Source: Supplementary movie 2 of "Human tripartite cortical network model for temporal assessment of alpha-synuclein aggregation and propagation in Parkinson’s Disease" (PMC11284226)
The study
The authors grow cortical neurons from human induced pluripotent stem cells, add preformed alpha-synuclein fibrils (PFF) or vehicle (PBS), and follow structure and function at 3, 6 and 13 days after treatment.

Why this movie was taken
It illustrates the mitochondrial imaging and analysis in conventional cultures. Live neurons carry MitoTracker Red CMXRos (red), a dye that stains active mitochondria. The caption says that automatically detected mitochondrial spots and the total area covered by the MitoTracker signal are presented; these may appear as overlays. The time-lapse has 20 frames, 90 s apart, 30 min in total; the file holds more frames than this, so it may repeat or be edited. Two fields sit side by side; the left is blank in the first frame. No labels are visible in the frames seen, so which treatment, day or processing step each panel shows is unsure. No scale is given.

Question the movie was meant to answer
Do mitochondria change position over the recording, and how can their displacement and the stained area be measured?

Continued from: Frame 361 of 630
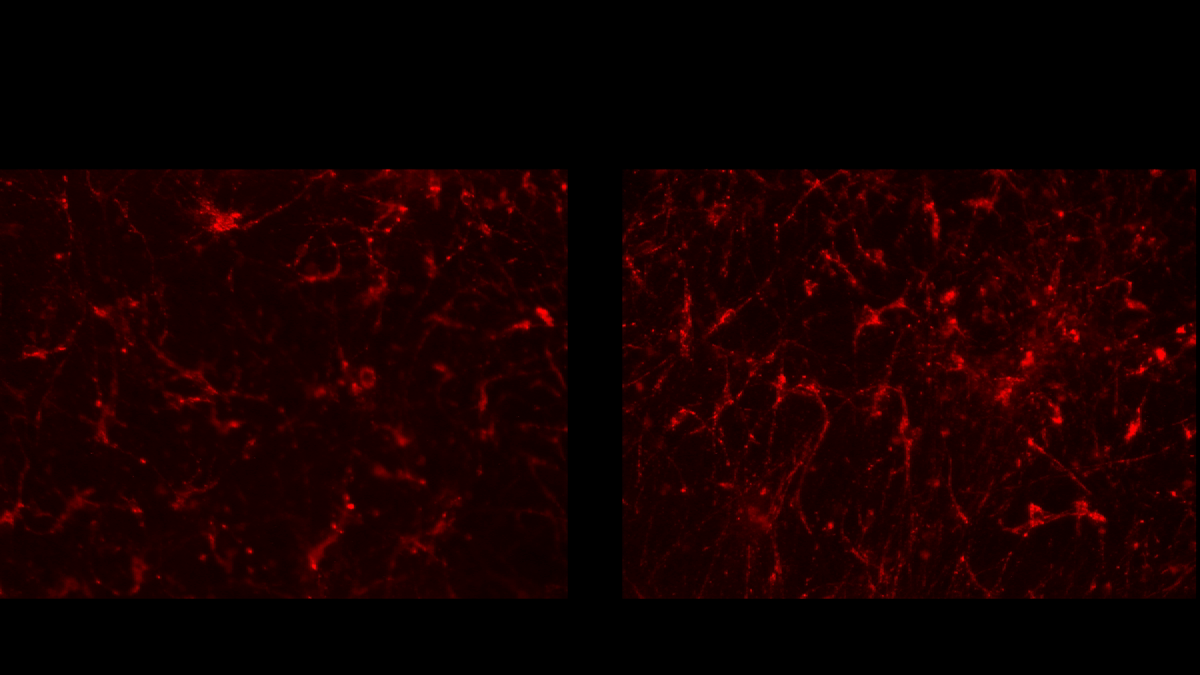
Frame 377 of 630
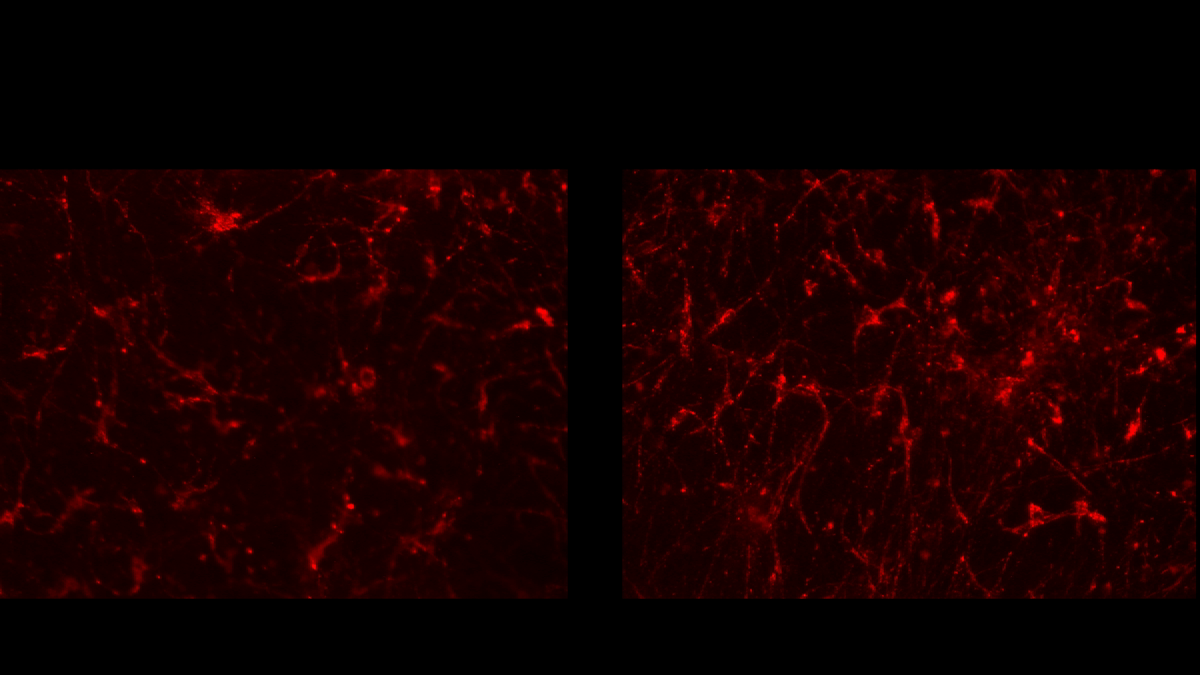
Mitochondria in both cultures keep their positions. In the PFF-treated network, the cell cluster, the straight mitochondria-rich process and the hooked process of the tapered cell are unchanged. Faint strands around the cluster become slightly softer or clearer without any punctum travelling along them. This short interval, possibly one held exposure, therefore adds no test of transport or of a fibril effect.

A spindle-shaped cell beside the cluster shows how unevenly one cell can distribute its mitochondria: its body is densely stained, while the thin process leaving it carries much weaker signal. In neurons generally, the soma is the main site of mitochondrial biogenesis and holds a large pool, from which motors supply the neurites, so this gradient is probably normal. It could also arise because the soma is thicker and its overlapping organelles add their signal. Similar soma-rich cells occur in the control culture, so the pattern is not evidence that fibrils trap mitochondria in the cell body.

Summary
Human cortical neurons spread mitochondria between their somata and long neurites, where ATP and calcium buffering are needed. In other neurons, kinesin and dynein move a minority while most stay docked. Here MitoTracker marks organelles that were polarised when loaded. The PFF-treated network is in view at frame 1 and the control by frame 3; labels shown from about frame 169 to 258 identify both as 3 days after treatment. A new exposure arrives about every 10 file frames until frame 301, and the last one is then held to the end. That makes 31 exposures, more than the stated 20, so each step is 60 to 90 s depending on whether the stated duration or interval is right. Through them the somata, clusters and most neurite puncta stay in place, without overt fragmentation or collapse, while a minority of stained structures move steadily. In the PFF-treated network a mitochondria-rich swelling slides along a straight process toward a thickly stained cell, and single puncta creep along fine neurites. In the control a spindle-shaped body slips along its neurite over roughly the first half and then stops.

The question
Yes, some mitochondria change position. The PFF-treated swelling moves about two and a half cell-body widths, in small steps in one direction, and the control body nearly one. Of the bright spots, about 11% of 502 in the PFF-treated field and 4% of 310 in the control end more than a fifth of a cell-body width from where they began. These include shifting neurites and somata as well as organelles. The control is dimmer and softer and there is one field per condition, so this is no evidence for a fibril effect. At one brightness threshold the stained area falls from about 12.2 to 11.7% in the PFF-treated field and from 8.0 to 6.5% in the control, where focus drift or dimming could account for it. Tracking and area thus answer different questions: the movers hardly change the area. No spot or area overlay appears anywhere in the file.

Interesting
First, the PFF-treated swelling slides inward while the stained end of its process withdraws about half as far, so the signal spreads along the shaft. I am confident of the movement, not of its cause. It may be a retracting neurite carrying docked mitochondria, as happens in chick sensory axons (PMC5544698), or a cluster moved by dynein. If a cell body is about 10 µm wide, it travels near 1 µm per exposure, far below the 0.6 µm per second of motor-driven mitochondria in hippocampal neurons (PMC2515853). A membrane marker with sparse mito-DsRed, imaged every 1–2 s, would separate them and reveal fast runs missed here.

Second, individual puncta in the PFF-treated network follow continuous paths, one toward the bright body at the base of an arching neurite, another slowing and then moving on toward the cell cluster. Slow transport and neurite creep both fit. Repeating this in several fields per treatment at days 3, 6 and 13 would test for a fibril effect.

Third, one ring-shaped control cell keeps its diameter and dark core while its rim dims by about 30%, more than the radiating cell nearby. It could be perinuclear mitochondria in a small soma drifting out of focus, or a stressed, swollen process. A ring-shaped soma also lies in the PFF-treated network, so rings are not specific to treatment. Nuclear, membrane and viability dyes with z-stacks would distinguish these.

